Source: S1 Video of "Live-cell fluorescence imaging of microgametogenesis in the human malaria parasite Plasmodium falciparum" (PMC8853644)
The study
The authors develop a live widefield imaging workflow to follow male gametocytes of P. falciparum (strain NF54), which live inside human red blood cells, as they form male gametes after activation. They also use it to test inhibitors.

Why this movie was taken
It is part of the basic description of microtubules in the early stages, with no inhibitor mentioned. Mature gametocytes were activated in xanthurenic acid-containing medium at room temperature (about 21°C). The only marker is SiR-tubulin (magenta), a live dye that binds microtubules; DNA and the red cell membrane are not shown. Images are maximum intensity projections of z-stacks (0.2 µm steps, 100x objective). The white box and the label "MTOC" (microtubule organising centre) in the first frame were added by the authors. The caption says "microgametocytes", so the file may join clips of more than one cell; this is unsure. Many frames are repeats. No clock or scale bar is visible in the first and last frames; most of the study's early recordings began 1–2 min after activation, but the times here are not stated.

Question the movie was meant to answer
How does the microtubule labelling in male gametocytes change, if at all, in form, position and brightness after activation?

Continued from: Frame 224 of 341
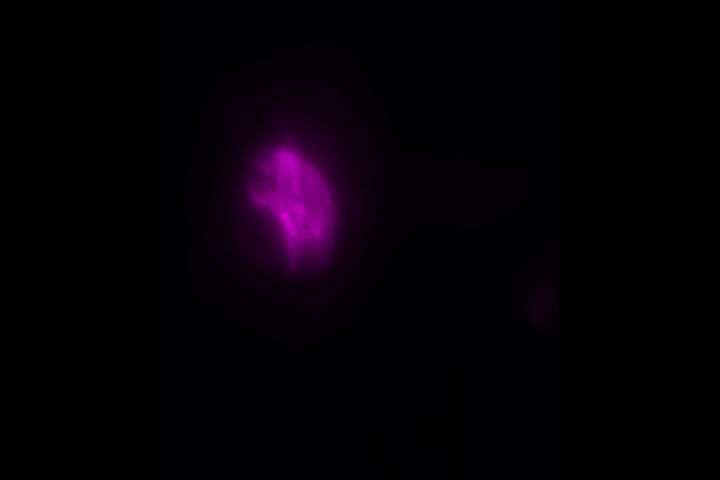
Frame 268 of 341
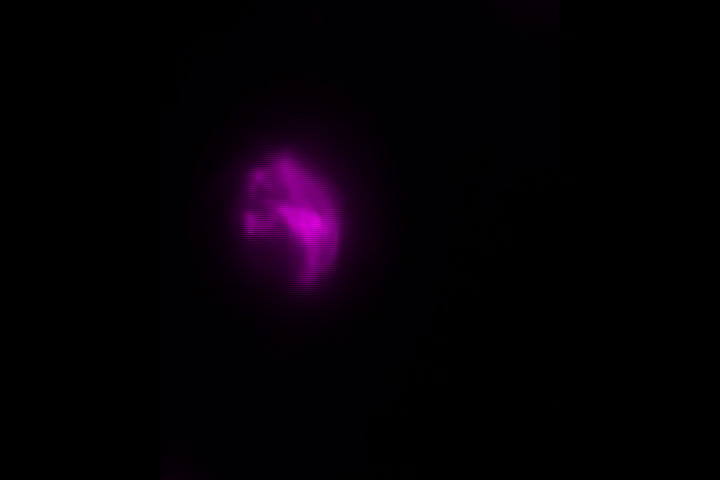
The male gametocyte is drawing its microtubules into thick, curved bundles that probably contain several axonemes each. The SiR-tubulin arms on one flank gradually reach farther out and separate, leaving a weakly labelled space between them and the main mass. On the opposite flank the smooth bowed edge persists, and the mass ends in a tapering, hooked tail. Curving along both sides fits axonemes too long for the cell bending against its boundary. The cell outline was already nearly circular and does not change, and total labelling levels off, so this is mainly rearrangement inside a rounded cell.

The brightest labelling settles into one patch mid-mass while the original focus becomes less prominent. This could be axonemes crossing, clustered basal bodies or an overlapped spindle. The weakly labelled space may be occupied by the nucleus, but no DNA marker confirms this.

The arms persist through small shifts of the cell, so they are real structures, although rotation could help expose them. Two of the later views, including the last, mix two successive time points, so fading strands there do not show depolymerisation. No flagellum emerges.

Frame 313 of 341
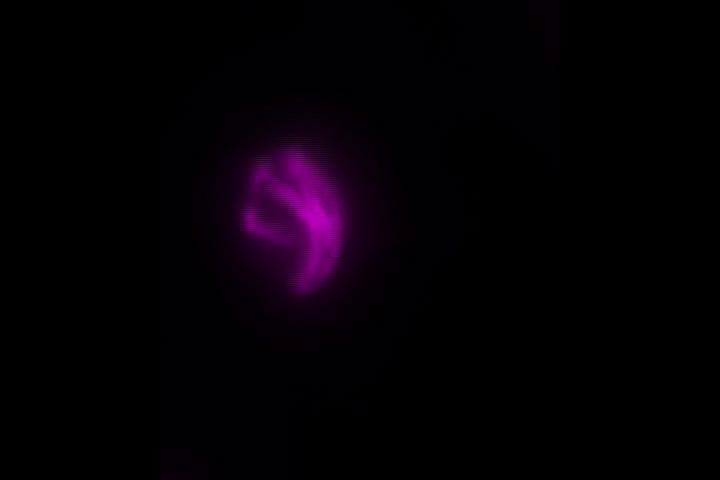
The male gametocyte is probably bending its axonemes into a peripheral coil as they become too long for the cell. The SiR-tubulin arms on one flank lengthen and shorten from view to view, but on balance reach farther. They fold back and nearly join into an angular loop around the weakly labelled space. On the opposite flank, the dense mass resolves into two or more curved, nearly parallel strands that run into the tapering tail.

The bright patch in the mass lengthens and becomes less distinct. This favours overlapping axonemes that are now lining up over the compact basal-body cluster or spindle I also considered, though a small spindle could still be hidden. From other work, axonemes reach about 14 µm and lie coiled around the nucleus before exflagellation (PMC8789139; in P. berghei, PMC10719364), so the dark centre may be the nucleus.

Total labelling is level or slightly lower, so rearrangement is better supported than added polymer, and rotation may open the loop to view. The outline stays nearly circular, and no flagellum emerges.

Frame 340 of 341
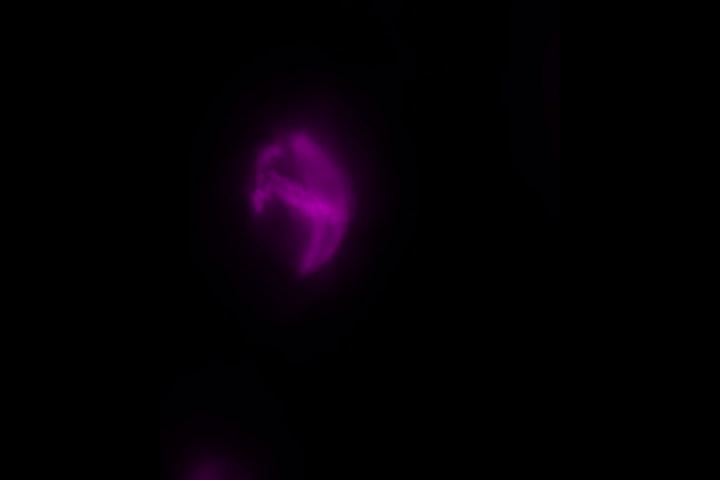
The male gametocyte keeps its axonemes assembled and bent inside the cell, but they do not settle into a tighter coil. The SiR-tubulin loop on one flank goes on opening and nearly closing, then at the end folds into a short hook whose lower arm is drawn up. This weakens my suggestion of progress toward a peripheral coil; long, bent axonemes shifting inside a rocking cell explain it better. Active beating cannot be inferred at this sampling.

On the opposite flank, curved parallel strands run into the tail until late, then blur into a broader, shorter wedge, probably as the cell tilts. The brightest patch becomes a band crossing the cell, which again favours overlapping bundles, though a spindle or basal bodies could be hidden there. A gradual dimming of about a tenth fits defocus or bleaching as readily as polymer loss.

No flagellum emerges, so the recording ends before exflagellation, having followed microtubules from one MTOC focus, through a spindle-like rod, to curved axoneme bundles.

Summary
The male gametocyte uses one MTOC to couple mitosis to flagellum building. From other work, nuclear spindle poles are linked across the nuclear envelope to cytoplasmic basal bodies, so separating poles also distributes the axonemes (PMC8789139). No clock is shown, so I give frames; each time point lasts about three frames except in four longer, labelled holds.

The cell began elongated, about twice as long as wide, with one faint SiR-tubulin focus (frame 1). Polymer built up there into a short bar (22–44), then a straight rod labelled as spindle (46–61). The rod pivoted, lengthened about 1.6-fold and brightened (61–104). Filaments splayed from both ends, fitting axoneme nucleation (104–127). Strands fanned across the cell (155–181), formed a denser basket (181–224), then thick curved bundles (224–313). At the end, bent bundles shifted without forming a stable coil (313–340). The cell rounded early, in parallel with the spindle: about 1.7 times as long as wide at frame 61, 1.3 at 104 and nearly circular by 154. No flagellum emerged. Cell rolling and possible recording gaps complicate the later steps.

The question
The movie answers this partly. Form changes clearly: a focus (1), a rod (46), a bundle with splayed ends (124), strands around two foci (172) and curved bundles (340). Position changes too, from one mid-cell site to a lengthwise bundle with two ends, then strands along the cell boundary. Total labelling more than doubles over 61–104 and rises by about half over 181–224. Outlying spots do not brighten in either period, favouring added polymer. It then levels off, and late dimming is ambiguous. Without DNA or basal-body markers, spindle and axoneme cannot be firmly separated, and axonemes cannot be counted. Timing after activation is unknown, and one clip, probably one cell, cannot show variation.

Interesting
First, the rod swings by nearly a right angle, from across the cell toward its long axis, before lengthening (61–104), and the cell rounds up over the same period. The spindle may be steered, or rounding may free it to turn. I am fairly sure of the pivot, less of its cause. Tracking poles in 3D with nuclear-envelope and membrane markers, with rounding blocked or delayed, would test this.

Second, filaments are longer or clearer at one end of the bundle (124–127), and a strand from the other end becomes clear later (154). The two basal-body sets may start axonemes unequally. My confidence is low, because tilt could hide filaments. Tagged basal bodies and axoneme lengths measured in 3D across many cells would decide.

Third, the late loop repeatedly opens and nearly closes, then folds into a hook before any flagellum emerges (about 270–340). Confined axonemes may store bending stress, or begin beating. I am fairly sure the label rearranges, but rocking may cause it. Faster 3D imaging with a membrane marker and dynein disruption would separate these.

